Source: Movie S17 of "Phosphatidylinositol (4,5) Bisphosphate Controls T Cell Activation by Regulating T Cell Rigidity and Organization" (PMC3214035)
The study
The authors ask what the membrane lipid PIP2 does when primary mouse T cells are activated by antigen presenting cells (APCs). They change PIP2 production or block access to PIP2, then follow cell shape, protein location and signalling.

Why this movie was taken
It is the PIP2-blockade example in the T cell receptor (TCR) series. A primed 5C.C7 TCR transgenic T cell expressing TCRζ-GFP was treated with 5 µM tatPLCδ PH, a cell-entering protein domain that binds PIP2. It meets a CH27 B cell lymphoma APC with 10 µM MCC agonist peptide. Time-lapse epifluorescence, 37°C, one time point every 20 s; 37 frames, so about 12 min. The paper describes DIC on top and, below, a top-down maximum projection of GFP (21 planes, 1 µm apart) in false colour, blue low to red high. The two frames checked show only a grey DIC-like view; the GFP panel may be missing from this file. No clock or scale bar is visible.

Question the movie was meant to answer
When access to PIP2 is blocked, where is the TCR in the T cell before and after it contacts an APC, and does this change over time?

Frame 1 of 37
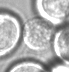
The system is a T cell meeting cells that can activate it. The primed 5C.C7 T cell reads MCC peptide held on MHC class II by CH27 B cells. In untreated couples, known from other work, TCR engagement triggers signalling and actin-driven spreading over the APC within a minute or two, and receptors gather at the interface, often at its centre. PIP2 supports this in several ways: it anchors ERM proteins and regulates actin at the cortex, and PLCγ cleaves it into IP3 and diacylglycerol. Here tatPLCδ PH should occupy PIP2 headgroups, so the test is whether the TCR can still be placed and held at the contact.

At this moment several cells are crowded together. A roundish, granular cell sits in the middle, closely apposed to the upper-right neighbour and separated from the left one by only a narrow gap. It shows no obvious leading lamella or trailing uropod, so I see no clear migratory polarity. It is probably the T cell, given its central position and somewhat smaller size than its neighbours, but transmitted light alone cannot prove that. The flattened upper-right border could be an early contact or simple crowding. TCRζ-GFP is not visible here, so receptor location remains unknown.

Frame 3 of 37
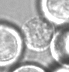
The central cell, still the likely T cell, is remodelling its cortex while its contacts shift. Within about 40 s its round outline becomes angular, with a thin margin pushed out on its free side between the left and upper-right neighbours, already visible after the first 20 s. Such a margin usually means local actin polymerization or a looser membrane-cortex attachment, so at this dose tatPLCδ PH has probably not frozen the cell surface. A small focus change could also sharpen this edge.

The gap to the right-hand neighbour closes as that cell comes closer, and the two borders now meet, making it a second candidate APC beside the upper-right one. The left neighbour first comes up to the T cell with a flattened face, then slides down along its flank by roughly a quarter to a third of a T cell diameter, while the T cell hardly moves. The neighbours therefore move independently, so this is not simple field drift. The T cell does not flatten broadly over either partner, so touching is not yet evidence of TCR engagement or a stable synapse. TCRζ-GFP remains unseen.

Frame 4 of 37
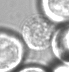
The likely T cell is still reshaping its cortex, but it has not committed to a partner. In 20 s the angular margin on its free side relaxes into a smooth, rounded border with a faint, broader rim. The corners were therefore transient, which fits a shallow protrusion spreading out or cortical tension rounding the cell up. The faint concentric lines outside the rim could be defocus fringes, so I would not call it a lamella.

The left neighbour slides well down along the T cell's flank while the T cell stays nearly in place, and the upper-right cell draws slightly away. A firm, adhesive synapse would probably have dragged the T cell along, so neither looks tightly coupled, although the T cell's left flank is now straighter. The meeting with the right-hand neighbour also looks weaker, with a narrow gap along the lower part of that border. That makes it a passing touch so far. TCRζ-GFP remains unseen, so nothing here shows how PIP2 blockade affects receptor position.

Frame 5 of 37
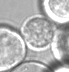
The likely T cell is being brought back against its left neighbour, and its flank begins to fit that cell's curve. The neighbour moves up and toward it within 20 s, leaving only a thin gap. The T cell's flank now dips slightly inward beside it, with a small rounded lobe just above. The dip could be early conformation to a partner or passive pressing; the lobe could be a bleb, where membrane bulges from a weakly held cortex. Blocked PIP2 could favour that by loosening ERM anchoring, but one lobe cannot show it.

The T cell also meets the right-hand neighbour along its opposite flank, yet stays round, without broad spreading on either partner. This suggests touching without a committed synapse.

Focus has shifted, so the brighter, smoother T cell rim is not evidence of rounding. The earlier rim lines, now gone, were probably defocus, and the left neighbour's slide was not lasting separation. TCRζ-GFP remains unseen.

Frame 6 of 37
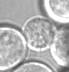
The likely T cell now fits its left flank more closely to the left neighbour. That neighbour moves further toward it within 20 s, and the inward dip becomes a longer, straighter border along the lower left flank. The small lobe above is reduced to a corner where this border meets the free surface, so it was probably the edge of a deforming contact rather than an independent bleb, as I suggested earlier.

This could be early adhesion, with integrins and TCR–MHC binding holding the surfaces together while cortical actin yields, or simply pressure from the advancing neighbour. Pressure fits at least as well, because the T cell stays round elsewhere and extends no clear lamella over its partner. Partial overlap in depth could also straighten the border.

The right-hand neighbour stays against the opposite flank, so the T cell is now apposed to two possible APCs. TCRζ-GFP is still unseen, leaving receptor engagement and placement unresolved.

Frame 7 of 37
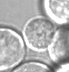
The likely T cell loses its close fit with the left neighbour and becomes more broadly apposed to the right-hand one. Its left flank rounds out again within 20 s as that neighbour backs off slightly, leaving a thin gap. A border that recovers so quickly fits an elastic cortex released from pressure, so the straight edge I described as possible early adhesion was probably passive or only weakly held.

On the opposite side, the right-hand neighbour moves in over the T cell's lower flank, and its own border bends to a corner where the two meet. Some of this apposition may be overlap in depth. The neighbour seems to do most of the moving, perhaps pushed by the out-of-focus cell below it, which is back after slipping from view 20 s earlier, while the T cell stays round and sends out no clear lamella. This is the better candidate for a lasting couple, but active spreading or TCR engagement is not shown. TCRζ-GFP remains unseen.

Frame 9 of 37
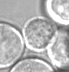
The likely T cell keeps its contact with the right-hand neighbour, which makes this pair the leading candidate for a stable couple. Their shared border persists for 40 s and becomes straighter, running from the pointed lower corner up toward the upper-right cell. The cell that had returned below is gone after 20 s, yet the neighbour does not fall back, so my suggestion that it was being pushed in now looks less likely. Adhesion, probably through integrins with or without TCR–MHC binding, fits better, although crowding and overlap in depth remain possible.

The T cell's upper-right side also reaches farther along this partner as a smooth, granule-poor margin. Organelles are usually excluded from actin-rich cortex, so this may be modest spreading, but a defocused edge could look similar. The contact already spans a little over half the T cell's diameter. The rest of the cell stays round, without the broad lamellum that the untreated couple in this series throws over its APC on coupling.

The left neighbour again closes its gap, which has not lasted before. TCRζ-GFP remains unseen, so receptor engagement is untested.

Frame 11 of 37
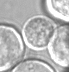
The likely T cell keeps its contact with the right-hand neighbour, now for at least 80 s, so this couple looks increasingly adhesive. The neighbour's visible shoulder shifts upward and becomes rounder, and the T cell's flank stays fitted to it, curving slightly inward. The interface is not clearly longer, so the pair is holding and re-fitting rather than spreading further.

The granule-poor margin on the T cell's upper-right side persists through these 40 s, then narrows and tapers to a small point at the top of the contact. That could be an actin-rich edge gripping the partner, or cortex drawn out as the adherent neighbour shifts; the upper-right cell moves away without pulling the T cell. If this margin was spreading, it was modest and local.

The left neighbour remains separated by a thin gap. The T cell stays round elsewhere, but that is not a sign of PIP2 blockade: the untreated couple in this series also returns to a round T cell about 80 s after coupling. TCRζ-GFP remains unseen.

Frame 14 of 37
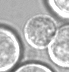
The likely T cell stays coupled to the right-hand neighbour, now for about 140 s. The left and lower neighbours draw away over this minute while the T cell shifts slightly toward its partner, so crowding is no longer a good explanation for the contact. Adhesion, probably integrin-based with or without TCR–MHC binding, fits better.

The small point at the top of the contact shortens to a blunt edge after 20 s, then is gone as the T cell rounds up. The edge therefore did not become a lasting grip; cortical tension probably pulled it back. The contact itself holds at about 60% of the T cell's diameter. The untreated couple in this series spreads on coupling with a broad lamellum, then settles within two minutes to a similar fraction, so contact width now does not mark a spreading defect. What this T cell lacked was a broad early lamellum. PIP2 blockade could cause that, but another T cell treated with the same reagent did form a transient one, and weak triggering would look alike.

A granule stands out near the interface, as it did 40 s earlier, but its sharpness varies with focus, so it does not establish organelle polarization. TCRζ-GFP remains unseen.

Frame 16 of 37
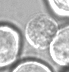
The likely T cell is loosening its round shape again while it holds the right-hand neighbour, now for about three minutes. Its outline becomes slightly angular after 20 s. By 40 s its top margin is thin and uneven, its upper right edge runs straighter to the contact, and a notch sets off a small lobe on its underside, close to the partner. The rounding I described last time was therefore temporary, and the cortex is still active. The lobe could be a local protrusion, or a bleb where membrane is poorly anchored, which blocked PIP2 might favour, but one lobe cannot decide between them. Some loss of rim sharpness is probably focus.

The T cell and partner both shift slightly the same way and stay joined, which supports adhesion. Their interface becomes straighter without clearly lengthening, so the couple is tightening or re-fitting rather than spreading further. The granule near the contact remains but does not move closer. TCRζ-GFP remains unseen.

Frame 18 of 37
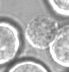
The likely T cell still holds its right-hand partner, now for more than three and a half minutes, and the couple re-fits without further spreading. The T cell's flank bulges toward the partner, whose facing border flattens to a sharper corner at the lower end of the contact. The partner may be yielding to the T cell's tension, but the doubled edges could also mean one cell lies partly over the other, so this is not clear evidence of a larger interface.

The notch and small lobe on the T cell's underside are gone within 20 s, so they were a brief cortical deformation. That fits either a retracted bleb or a failed protrusion.

The left and upper-right neighbours shift while the couple stays in place, again favouring adhesion over crowding. Dark granules near the contact vary from frame to frame, so organelle polarization is not shown. TCRζ-GFP remains unseen, leaving the effect of PIP2 blockade on receptor placement open.

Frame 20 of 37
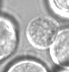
The likely T cell still holds its right-hand partner, now for more than four minutes, and the couple re-fits without further spreading. The partner's sharp lower corner persists for 20 s, then softens into a smoother curve, and its visible shoulder settles lower. The corner was therefore temporary, as expected when a tense cortex yields and recovers. A cell now pressing on the partner's underside may contribute, so the T cell need not be driving this.

The left neighbour becomes angular within 20 s, then rounds and withdraws, leaving a wide gap, while the couple stays joined. That favours adhesion. It also shows that a cell outside the couple reshapes quickly, so the T cell's own brief deformations are weak evidence for a PIP2 effect.

Dark granules remain beside the interface throughout these 40 s, more consistently than I suggested last time. Organelles may be held there, but no directed movement shows polarization. TCRζ-GFP remains unseen.

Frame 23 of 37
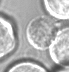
The likely T cell holds its right-hand partner, now for more than five minutes, and its cortex changes abruptly where a second possible APC approaches. For 40 s the couple is nearly steady and the T cell's upper-right edge stays smooth. Over the next 20 s the upper-right neighbour moves down against that edge, which becomes uneven, and a small blunt lobe juts into the cleft between the two neighbours. The lobe may be a local actin protrusion, a bleb from weakly anchored membrane, or cortex squeezed by the newcomer; overlap in depth could also obscure the rim there.

The interface with the partner turns from smooth to scalloped without clearly lengthening, so local re-fitting is more likely than synapse spreading. The dark zone beside it persists, but similar dark fringes surround the neighbours, so my suggestion of organelles held there was too strong. TCRζ-GFP remains unseen, leaving receptor placement unresolved.

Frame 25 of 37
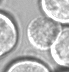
The likely T cell fills out the cleft between its two possible APCs instead of keeping a separate protrusion there. The small lobe shortens within 20 s, and by 40 s a smooth, rounded margin has taken its place and meets the right-hand partner slightly higher up. A bleb retracted by recovering cortex, or a protrusion that broadened, would both look like this. The upper-right neighbour keeps moving down against the T cell, so squeezing may also shape this margin, and overlap hides part of the border.

The interface with the partner stays scalloped at 20 s, then smooths. It lengthens only modestly, if at all, so this is closer fitting rather than further spreading. T cell and partner shift together, still coupled after about six minutes, while the cell pressing on the partner's underside withdraws, which again favours adhesion.

The dark patch now lies behind a paler margin, so it may be partly intracellular after all, though organelle polarization is not shown. TCRζ-GFP remains unseen.

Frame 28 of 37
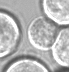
The likely T cell gives up the rounded margin that filled the cleft between its two possible APCs, and its surface there becomes two flatter faces. The pale margin is gone within 20 s. The T cell is briefly angular toward the cleft at 40 s, and by 60 s its upper-right face is straight to slightly dented beside the upper-right neighbour. That margin was therefore another short-lived cortical shape, either retracted by actomyosin tension or pressed back by the neighbour.

The right-hand partner also straightens its facing border, and the couple stays joined at the lower end after about seven minutes. Higher up, a dark band now separates T cell and partner, so the closer fit I described has probably partly loosened, although overlap and optical fringes blur this. The dark patch merges into that band, making an organelle cluster less likely.

The left neighbour approaches without touching. A contact that narrows after some minutes does not by itself point to PIP2 blockade, because the untreated couple in this series also narrows its contact after coupling; TCRζ-GFP remains unseen.

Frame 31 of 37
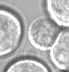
The likely T cell pushes back into the cleft and closes up again on its right-hand partner, while its face beside the upper-right neighbour stays flat. The flattened face keeps the same inward set for these 60 s, even as that neighbour slides away sideways. Either the neighbour still presses on it or the cortex holds the moulded shape; a simple springing back is not seen.

By 60 s the T cell's side reaches farther into the cleft as a corner between the two neighbours and follows the partner's straight border, while the dark band between them narrows. The partner's lower shoulder also shifts slightly under the T cell, so either cell, or overlap in depth, could account for the closer fit. The loosening I described was therefore brief or partly optical.

The couple has now lasted about eight minutes, and the T cell stays round on its free side. Adhesion is holding, but whether TCRs are engaged or gathered there is unknown, because TCRζ-GFP remains unseen.

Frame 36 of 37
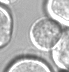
The likely T cell keeps its adhesive hold on the right-hand partner, now for nearly ten minutes, and its flattened upper-right face finally rounds out. For most of these 100 s that face stays straight against the upper-right neighbour and draws to a point in the cleft. In the last 20 s, as that neighbour lifts slightly, the flank becomes evenly convex. This fits outside pressure moulding a soft cortex that recovers when released, although internal tension could also round it.

T cell and partner shift slightly together and stay joined along a straight border that does not clearly lengthen. The partner's facing margin turns bright and uneven by the last 40 s; its cortex may be yielding to the T cell, but overlap or focus could also produce that. The left neighbour withdraws steadily without tugging on the T cell, so their repeated approaches left no lasting attachment.

The contact still spans about 60% of the T cell's diameter, much as in the settled untreated couple of this series, so its shape does not reveal a defect from PIP2 blockade. TCRζ-GFP is still unseen, so receptor placement cannot be judged.

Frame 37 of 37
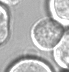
The likely T cell yields again between its two neighbours while keeping its hold on the right-hand partner, now for about ten minutes. Within 20 s its upper-right face flattens slightly against the upper-right neighbour and its side draws to a blunt corner in the cleft. The cortex looks soft and elastic, moulded by crowding, though active protrusion into the cleft is possible.

The border with the partner stays closed and becomes smoother without clearly lengthening. Couple, upper-right cell and untouched lower cell all shift the same way, so this shared movement may be drift and adds little evidence for adhesion. The left neighbour moves oppositely, widening its gap.

The movie thus ends with a lasting contact of settled width and a deformable cortex. A similar final contact forms in the untreated couple of this series, so outline alone does not show what PIP2 blockade changed. TCRζ-GFP never appeared, so TCR placement before or after contact remains unanswered here.

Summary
A 5C.C7 T cell reads MCC peptide on a CH27 B cell through its TCR. In untreated couples, known from other work, signalling then drives actin-based spreading, and receptors gather at the interface. PIP2 supports this through ERM anchoring, actin regulation and PLCγ signalling, so tatPLCδ PH should weaken several steps at once.

The likely T cell, identified only by its smaller size and its position, begins round, without a clear uropod or lamella. It makes passing contacts from 0:40. The left neighbour dents its flank by 1:40, but the dent recovers by 2:00. From about 2:00 to 12:00 it stays apposed to one partner, probably by adhesion. The contact soon spans about 60% of the T cell's diameter and stays near that, although it partly loosens near 9:00 and closes again by 10:00. The cortex remains active or deformable: a notch and lobe appear at 5:00, and another lobe at about 7:20 gives way to a smooth margin by 8:00. Its face beside the upper-right neighbour is flattened from about 8:20 to 11:20 and rounds out at 11:40. No broad early lamellum is seen. At 12:00 the T cell is again moulded between two neighbours.

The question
This movie, as supplied, does not answer the question. TCRζ-GFP is not visible in any frame, so receptor position before contact, after contact and over time cannot be judged. Transmitted light cannot substitute for it, because a closed border does not show TCR engagement or clustering.

The frames show only the setting in which receptors would be scored: changing contacts in frames 1–6, then one lasting apposition from frame 7 to frame 37. Its shape does not reveal a blockade effect. The untreated TCRζ-GFP couple in the same series (Movie S12) first spreads over about 90% of the T cell's width, then rounds up and settles at about 60–75%, much like this one. For receptors, the authors' captions describe rapid, sustained central TCRζ accumulation in that untreated couple, and only transient central accumulation when PIP5Kγ is knocked down (Movie S16). Less stable central accumulation here is therefore a reasonable prediction, but these frames do not test it. The missing GFP projection is needed.

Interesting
1. The couple persists for ten minutes at a normal-looking width, but without the broad lamellum that opens the untreated encounter. Adhesion may need less available PIP2 than the first spreading step does. Confidence is moderate for persistence and low for the cause, because this T cell was already crowded and another cell given the same reagent (Movie S11) did form a transient lamellum. Compare mutant PH domain, no peptide and LFA-1 blockade on isolated couples, scoring lamella in the first minute while imaging calcium and F-actin.

2. The T cell's dent beside the left neighbour recovers within 20 s, and small lobes disappear within 20–40 s, whereas the face pressed by the upper-right neighbour stays flat for about three minutes before rounding within 20 s. Its cortex may be soft but elastic, perhaps with weakened ERM anchoring. Confidence is moderate for deformability and low for a PIP2 effect, because crowding and focus contribute. Measure tension by micropipette or tether pulling, with and without active ezrin, and image F-actin to separate blebs from protrusions.

3. The left neighbour, a possible APC, approaches repeatedly without lasting attachment and reshapes itself. It may present less peptide or ICAM-1, or the T cell may already be committed. The reagent might also reach APCs. Confidence is low. Label the cell types, measure APC ligands, track fluorescent tatPLCδ PH, and offer isolated T cells two defined APCs.

